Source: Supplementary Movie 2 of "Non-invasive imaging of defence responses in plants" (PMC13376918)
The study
The authors put a fungal bioluminescence pathway into plants so that they make light without added substrate. In the reporter lines, a jasmonate- or salicylate-responsive promoter drives the luciferase nnLuz, and the plants are filmed in the dark with a consumer camera during wounding, infection or pest attack.

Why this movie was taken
It shows the comparison line for the hormone reporters. These 4-week-old Nicotiana benthamiana express all the pathway genes constitutively, with nnLuz under the 35S promoter. Four labelled groups of plants: infiltration with buffer (upper left), Pseudomonas savastanoi, a hemibiotrophic pathogen (upper right), Pectobacterium carotovorum, a necrotrophic bacterium (lower left), and Agrobacterium tumefaciens (lower right). False colour shows luminescence intensity, from dark blue (low, 124) to white (high, 5338). One 30 s exposure every 30 min for 48 h; elapsed hours are printed at lower right. Infiltration sites are not marked and there is no scale bar.

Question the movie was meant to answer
In plants whose luciferase is not under a hormone-responsive promoter, does light emission change after infiltration with buffer or bacteria, and if so where, when and in which groups?

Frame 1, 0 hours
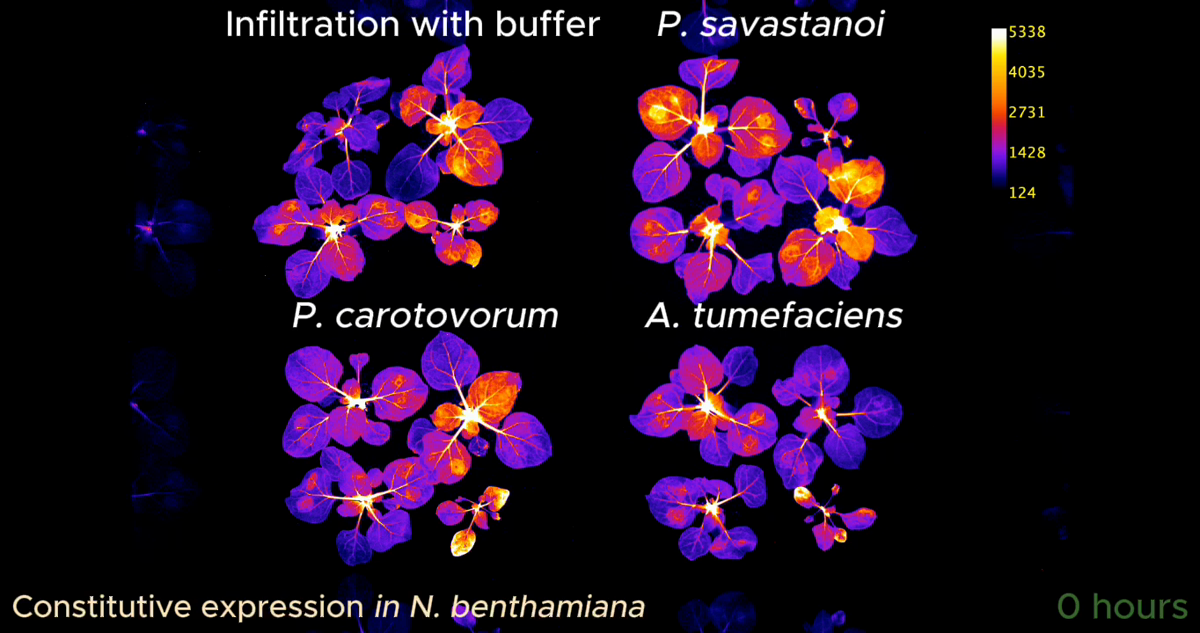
These *Nicotiana benthamiana* plants make their own light by tapping phenylpropanoid metabolism. Known from earlier work, the fungal enzymes convert caffeic acid to hispidin and then to 3-hydroxyhispidin, which nnLuz oxidises with oxygen to emit light; a hydrolase can return the product to caffeic acid. Because 35S drives nnLuz here, glow should follow mainly precursor supply, cofactors, oxygen and cell health, rather than jasmonate or salicylate signalling. The experiment asks whether infiltration, a hemibiotroph, a tissue-macerating necrotroph or *Agrobacterium* alters that output anyway.

At 0 hours every plant is already running the pathway, most strongly in the shoot apex, petioles and main veins, with expanded outer blades much dimmer. This probably reflects rich phenylpropanoid supply in growing and lignifying tissue, though thicker tissue and 35S activity could also contribute. Some blades carry rounded brighter patches, several with a small dark centre, in the buffer group as well as the bacterial ones. These are probably fresh infiltration sites responding to syringe pressure, wounding or fluid, since pathogen-specific effects should not yet have developed. Plants also differ within groups: a small one in the *P. carotovorum* group has near-saturated leaves, so later changes must be judged against each leaf's own start.

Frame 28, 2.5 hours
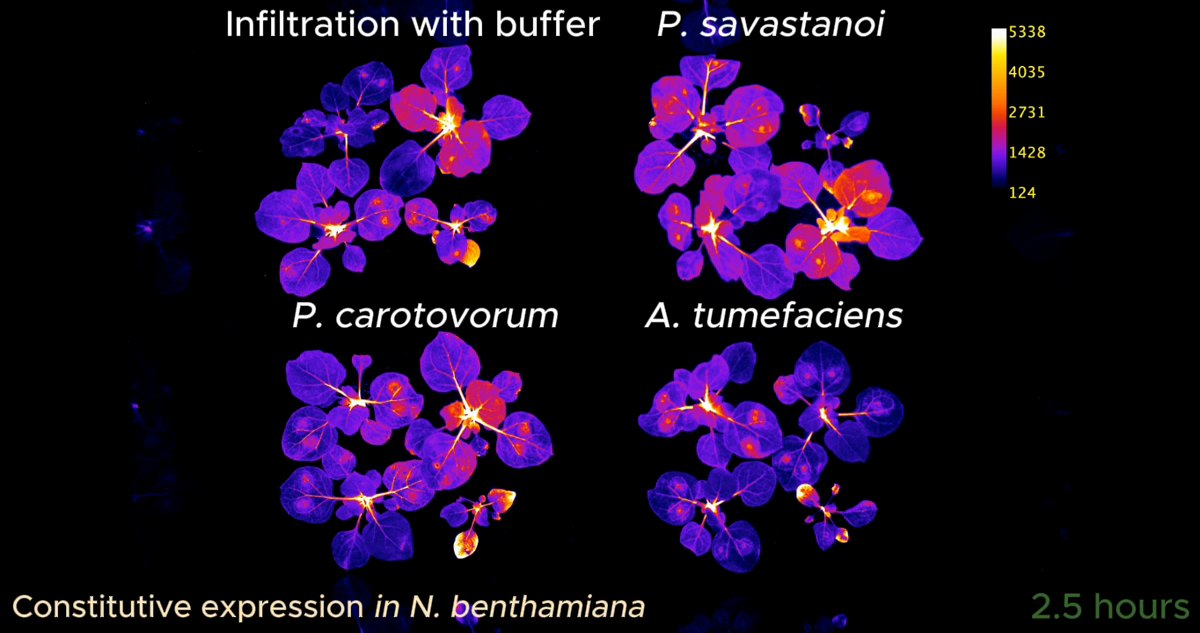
All four groups lose about a third of their light at once, almost all of it from expanded blades, and then recover slowly. Most of the loss falls between the first two exposures and it ends within about an hour; whole-plant light then creeps up a little. The buffer plants behave the same way, so pathogens are not needed to explain it. Because darkness continues while the fade stops, steadily failing photosynthetic carbon is a poor fit. A subsiding burst from handling and infiltration, or a short metabolic adjustment to darkness, is more likely. Apices and main veins stay bright, suggesting that they retain more substrate or enzyme.

By 2.5 hours, compact spots, often paired on one blade, have re-emerged after fading, clearly in the bacterial groups and on some buffer leaves. This supports the earlier reading of infiltration sites and suggests a delayed tissue response. Locally increased phenylpropanoid synthesis is a likely cause, although draining fluid could also restore oxygen. Its presence with buffer points to injury or infiltration, without excluding added bacterial effects. Some leaves have also changed posture, notably one *P. savastanoi* blade that now looks narrower, so part of their apparent change is viewing angle.

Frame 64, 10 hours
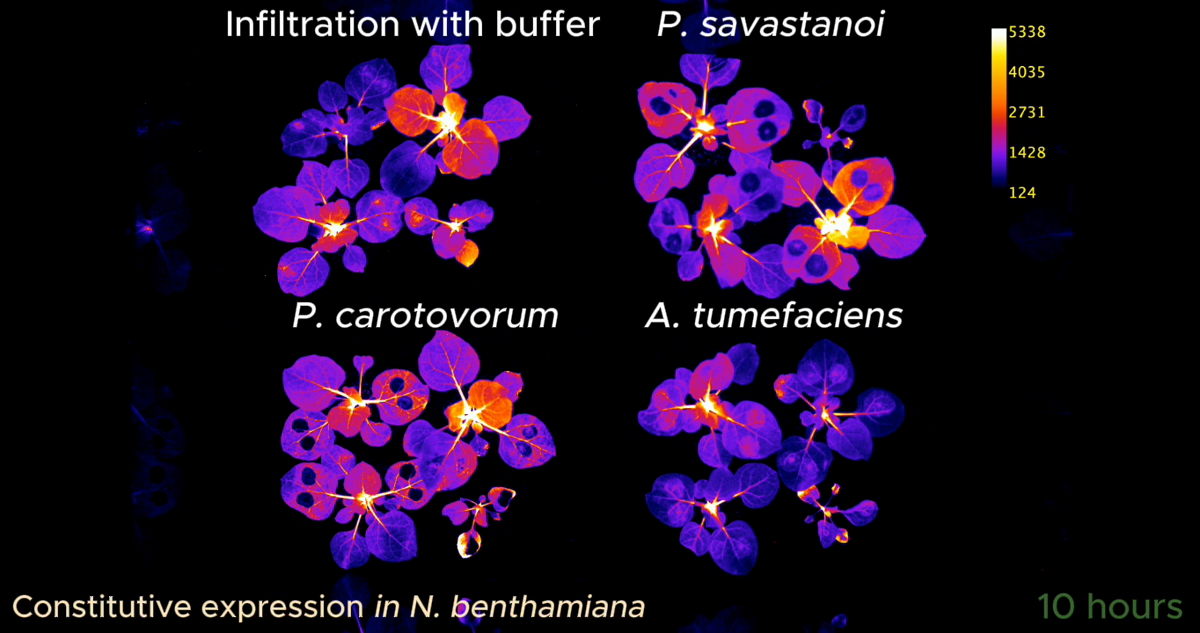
Two bacteria now shut down light production in the infiltrated tissue, while buffer and *Agrobacterium* do not. *P. savastanoi* patches lose their early glow and begin to darken soon after 5 hours, first as halos around a still-glowing centre, then as paired rounded dark zones that deepen through 10 hours. The centre, probably the pressed inoculation point, goes dark last. Most *P. carotovorum* patches follow at about 7.5 hours, then darken quickly into sharper, nearly lightless zones. The smallest plant of that group is earlier: a dark wedge spreads through one of its near-saturated leaves from about 5 hours. *Agrobacterium* sites keep only a diffuse glow, and buffer sites small bright spots, so injury alone does not explain the shutdown.

With nnLuz under 35S, the likely cause is failing cells or lost substrate. For *P. savastanoi*, type III effectors probably trigger hypersensitive-like death or metabolic collapse; for *P. carotovorum*, its known secreted pectin-degrading enzymes [PMC10384996] probably rupture cells. Light alone cannot prove death.

Tissue outside the patches stays lit, and some surrounding blades brighten. Young leaves and apices also brighten in buffer plants, so that rise is partly pathogen-independent, perhaps rhythmic or developmental precursor supply.

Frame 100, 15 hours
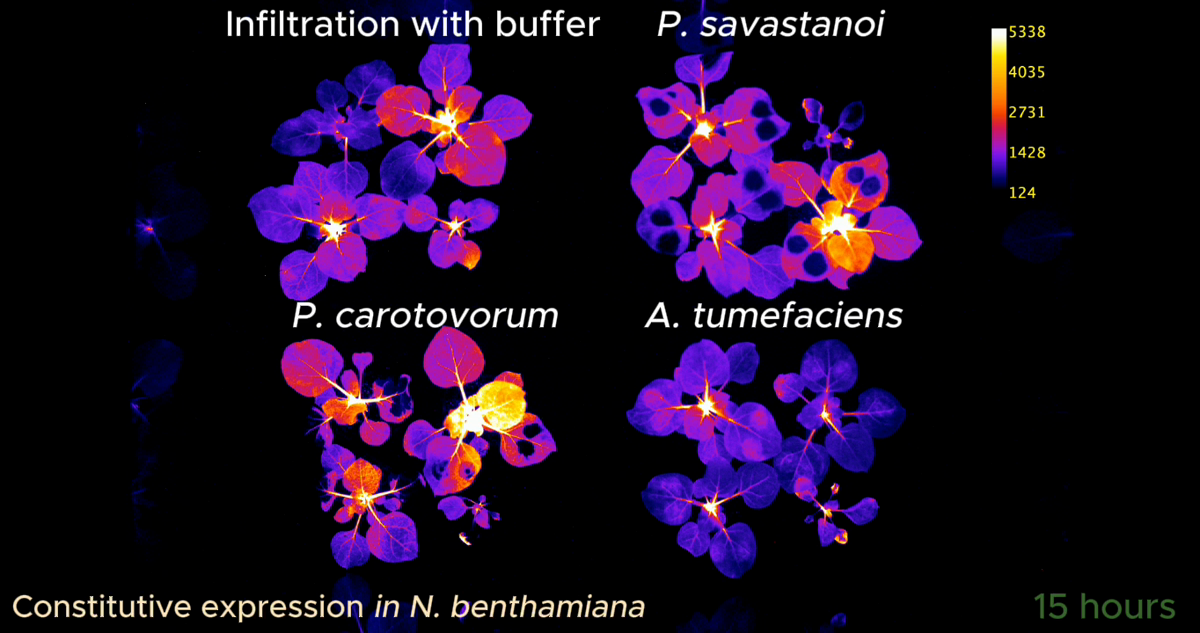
*P. carotovorum* now escapes its infiltrated zones and collapses whole blades, whereas *P. savastanoi* damage stays largely confined. From about 12.5 hours, *P. carotovorum* dark zones widen and merge, and by 15 hours several blades are shrivelled, dim remnants while their petioles still glow. The smallest plant's two near-saturated leaves shrink to a bright fragment. Spreading pectinases and other secreted enzymes probably dissolve cell adhesion and release water; lignified vascular tissue would resist longer. One leaf develops its hole later, so timing varies. *P. savastanoi* zones darken and their blades buckle, consistent with local cell collapse and drying.

Under this damage, plants share one slow wave of light. Buffer, *P. savastanoi* and *Agrobacterium* plants all brighten, buffer by roughly a fifth, crest together shortly before the 15-hour mark and are already falling. The wave therefore needs no pathogen, and it happens in darkness. *P. carotovorum* plants add to it: some leaves without lesions brighten about 1.7-fold, nearly to saturation near one apex, against at most about 1.3-fold in comparable buffer leaves, which then dim. Damage signals, such as pectin fragments or jasmonate, probably raise phenylpropanoid flux at a distance, although stress can also modulate 35S. Buffer spots fade and *Agrobacterium* sites stay alight, without collapse.

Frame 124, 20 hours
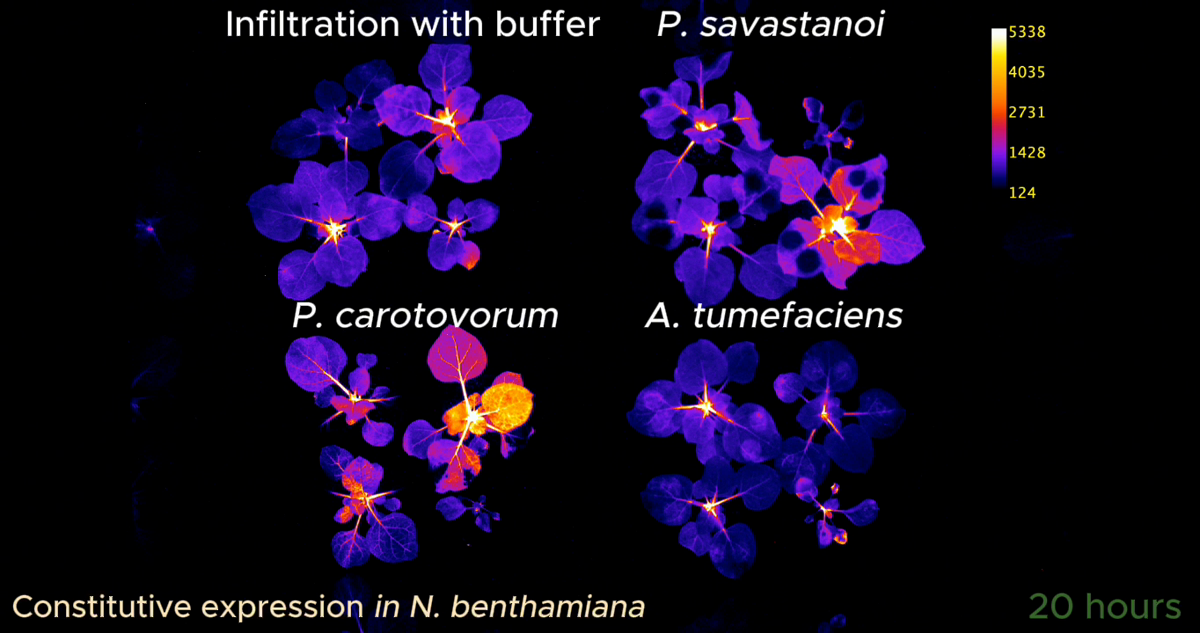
Every group now lowers its light output, including the buffer plants, which lose about a third in this interval, so the general decline does not need a pathogen. Expanded blades and young leaves fade steadily while apices and main veins stay brightest. This is the falling side of the wave that crested just before 15 hours. As the same plants brightened for hours in the same darkness, a circadian fall in phenylpropanoid supply is at least as likely as carbon reserves running down; both may act.

Against that decline, *P. savastanoi* damage goes beyond its patches. Infiltrated blades of one plant shrink and fold by 20 hours, and rim tissue on another dims around its lesions, so "largely confined" now holds only for the sharp dark zones, still clear on the brightest plant. Dead patches probably lose water and pull on living tissue.

*P. carotovorum* finishes the late-lesioning leaf: its holed blade crumples to remnants by about 17.5 hours. Elevated distal glow fades in one plant but persists in another, where an upper leaf dims then partly recovers, suggesting continuing stress-driven precursor supply. *Agrobacterium* sites remain slightly brighter than their fading blades, suggesting sustained local metabolism without collapse.

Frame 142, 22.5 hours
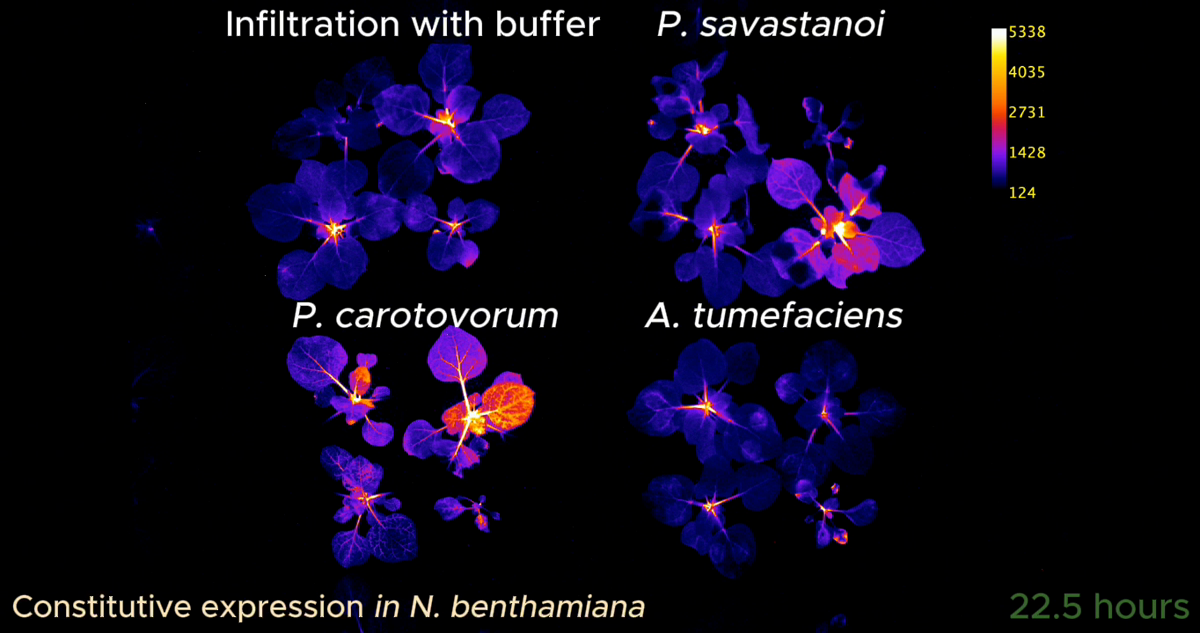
*P. savastanoi* lesions now bring down whole blades. One infiltrated leaf on a dimmer plant shrivels to a narrow, twisted strand within about an hour, while another fades around a petiole and midrib that still glow. The brightest plant lags: its upper infiltrated blade folds across its lesions, but the lower blade still lies flat with both dark zones plain. Dead patches probably lose water and turgor until the lamina cannot hold its shape, while stiffer, lignified veins survive. The slower course than in *P. carotovorum* fits local cell death followed by drying, rather than enzymatic maceration.

All groups, buffer included, keep dimming, consistent with falling precursor supply. One *P. carotovorum* plant breaks the trend locally: a young leaf near its apex brightens by about 40% to a peak near 22.5 hours, and a lobe of its neighbour lights up, while adjoining leaf tissue fades. Stress-driven precursor supply in single leaf sectors is a likely cause; a small change of posture could contribute. In another plant of this group blades fade between the veins and a fine vein network stands out, so mesophyll output falls faster than vascular output; the light alone cannot tell lost precursor from lost enzyme. *Agrobacterium* sites stay faintly brighter than their blades, without collapse.

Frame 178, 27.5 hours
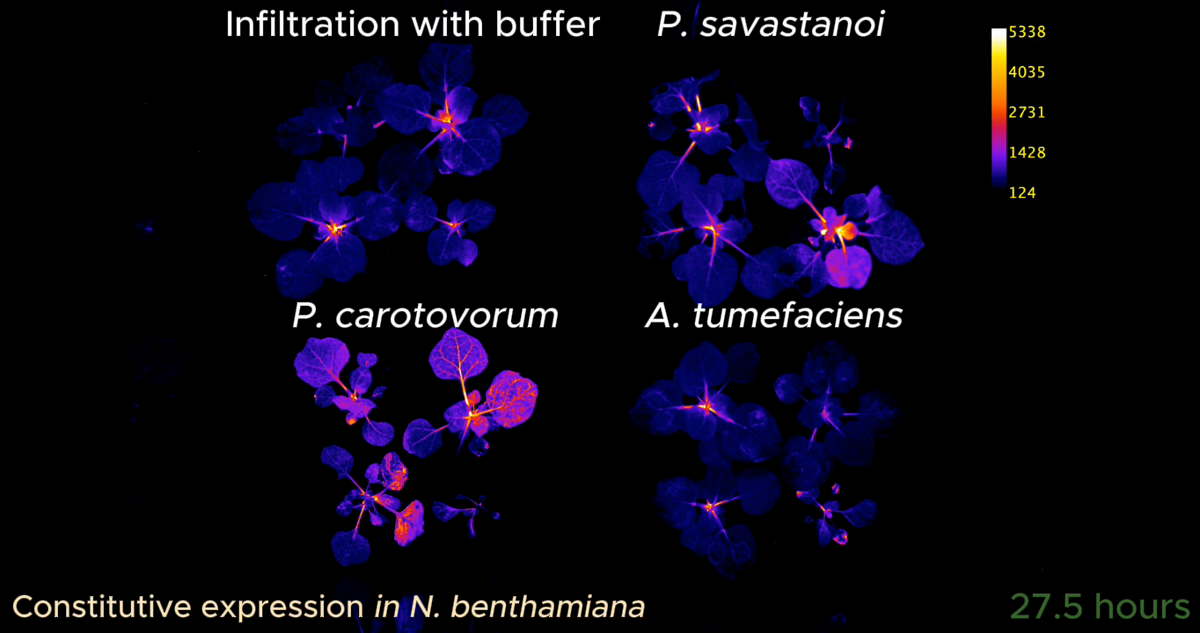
A second *P. carotovorum* plant produces a late burst of light, in two blades, while the other groups keep declining. One blade brightens first, from its base, near 25 hours. A second, just before dim between its veins, then lights up in coarse interveinal patches by about 26 hours, shrinks and angles, and is slightly past its peak by 27.5 hours. A sibling blade keeps fading, so the trigger is leaf-specific. The dim mesophyll evidently still held working enzymes and lacked mainly substrate. Probably wilting or arriving bacteria induced phenylpropanoid synthesis, or leaking vacuoles released stored caffeoyl compounds. Folding may concentrate the glow, but hardly explains its patchiness.

The previously brightest *P. carotovorum* plant loses much of its elevation and one lower blade collapses; the smallest plant withers to strands. The brightest *P. savastanoi* plant also dims, and its blades now crumple until the paired dark zones are hidden, which is not recovery; strong light stays near its apex. Buffer plants simply fade and level off. *Agrobacterium* plants fade too, but on one leaf the infiltration sites change from filled glowing patches to faint rings around dimmer centres, which the buffer sites do not show. Local cell damage or a spent defence response could explain this; the blade does not collapse.

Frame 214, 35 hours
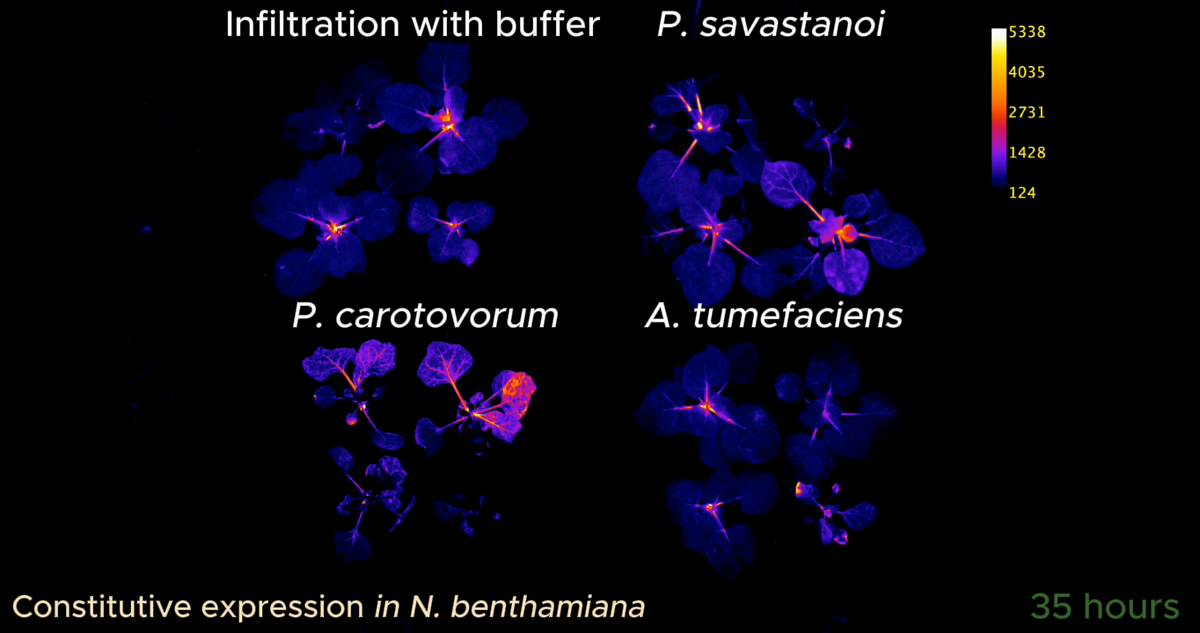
*P. carotovorum* tissue now passes through bright bursts that end in collapse. In the plant that flared earlier, both flaring blades dim by about 30 hours and shrivel; a small patch on a neighbouring blade then lights up, and by 35 hours it too has gone dark, leaving faint remnants. In the other large plants, blades swing abruptly near 32.5 hours, one plant shortly after the other, probably as softened petioles or lost turgor let them drop. One swung blade glows more than twice as brightly where it comes to rest, with its petioles, then fades over about an hour and a half. Part of that is a blade moving into view, but the fade after it stops moving is real loss. Another plant's folding blade carries an intense sector that still glows at 35 hours; this sector gains little over its level before folding, so overlap explains most of its prominence.

Light followed by collapse favours a terminal release of stored phenolics onto still-active enzymes, or a last stress response before cells fail, over lasting defence.

In the smallest *Agrobacterium* plant, a bright leaf edge comes into view. This leaf was near-saturated at the start and was later covered by a neighbour's blade, so it is mainly being uncovered, not newly induced. Buffer plants stay nearly steady. *P. savastanoi* keeps bright petioles while its brightest blades and apex dim.

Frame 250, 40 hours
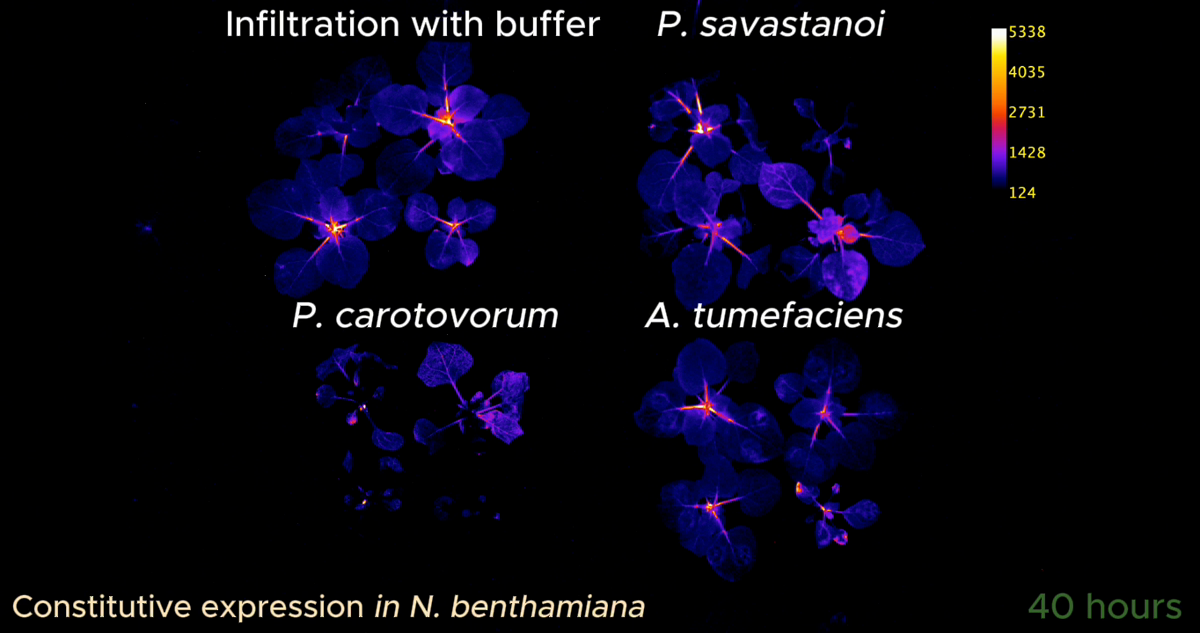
Buffer and *Agrobacterium* plants recover light while *P. carotovorum* plants lose most of theirs. In the buffer plants, apices, petioles, main veins and young blades brighten gradually, clearly by about 37.5 hours, gaining roughly a third and cresting just before the 40-hour mark; *Agrobacterium* plants do the same. Since they are still in darkness, some of the earlier decline was reversible. The two crests lie about 25 hours apart, which suggests circadian control of phenylpropanoid supply, though two peaks cannot prove a rhythm. The second crest reaches only about a quarter of the first, so a longer loss, perhaps of carbon reserves, underlies it.

*P. carotovorum* plants do not share the rise. The intense sector fades smoothly, two veined blades crumple from about 37 hours, and the lower plants shrink to fragments. Petioles that outlasted their blades now dim too, so vascular tissue probably only delays failure as maceration and water loss advance. *P. savastanoi* is mixed: one apex brightens, while the brightest plant dims slightly near its apex but keeps glowing blades. In *Agrobacterium* plants the rise again outlines ring-shaped sites around dim or perforated centres on one leaf, so that tissue recovers less than its rim.

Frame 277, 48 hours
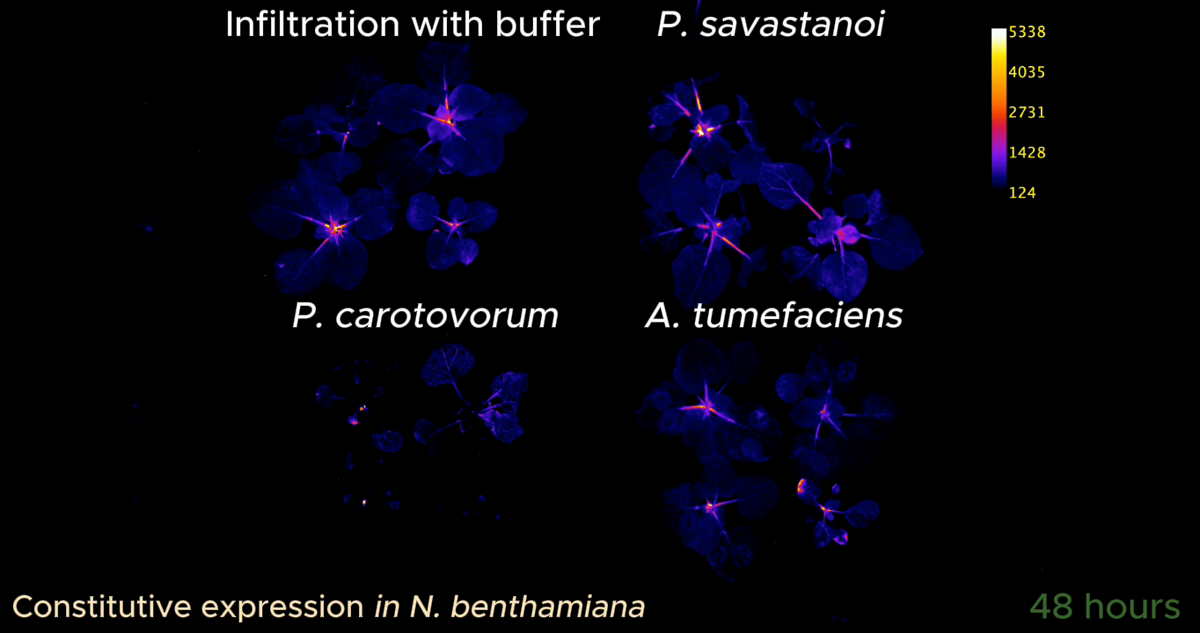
Surviving plants lose the light they had regained, with no new blade burst or collapse. Buffer blades, petioles and young leaves fade gradually to about half their last crest, as do *Agrobacterium* plants, while apices and main veins stay brightest. A second fall after a second rise fits a roughly daily rhythm in phenylpropanoid supply, although carbon depletion in darkness could contribute.

*P. carotovorum* tissue dims further: the last large blades fade to faint veined outlines, and the two most damaged plants keep only a few compact bright points, probably surviving apical or petiole tissue. *P. savastanoi* plants diverge, with one apex and its petioles staying intense while the formerly brightest plant loses light from its young leaves and blades. The smallest *Agrobacterium* plant keeps a bright leaf edge, a remnant of a leaf that glowed strongly from the start, and sites on another leaf end as faint rings around dark centres.

So 35S-driven light is not a flat baseline. Buffer plants themselves rise, fall about fivefold and recover only partly; *P. savastanoi* and especially *P. carotovorum* add local loss and collapse, with transient bursts in *P. carotovorum*. Hormone-reporter signals need judging against same-time buffer plants as well as these viability effects.

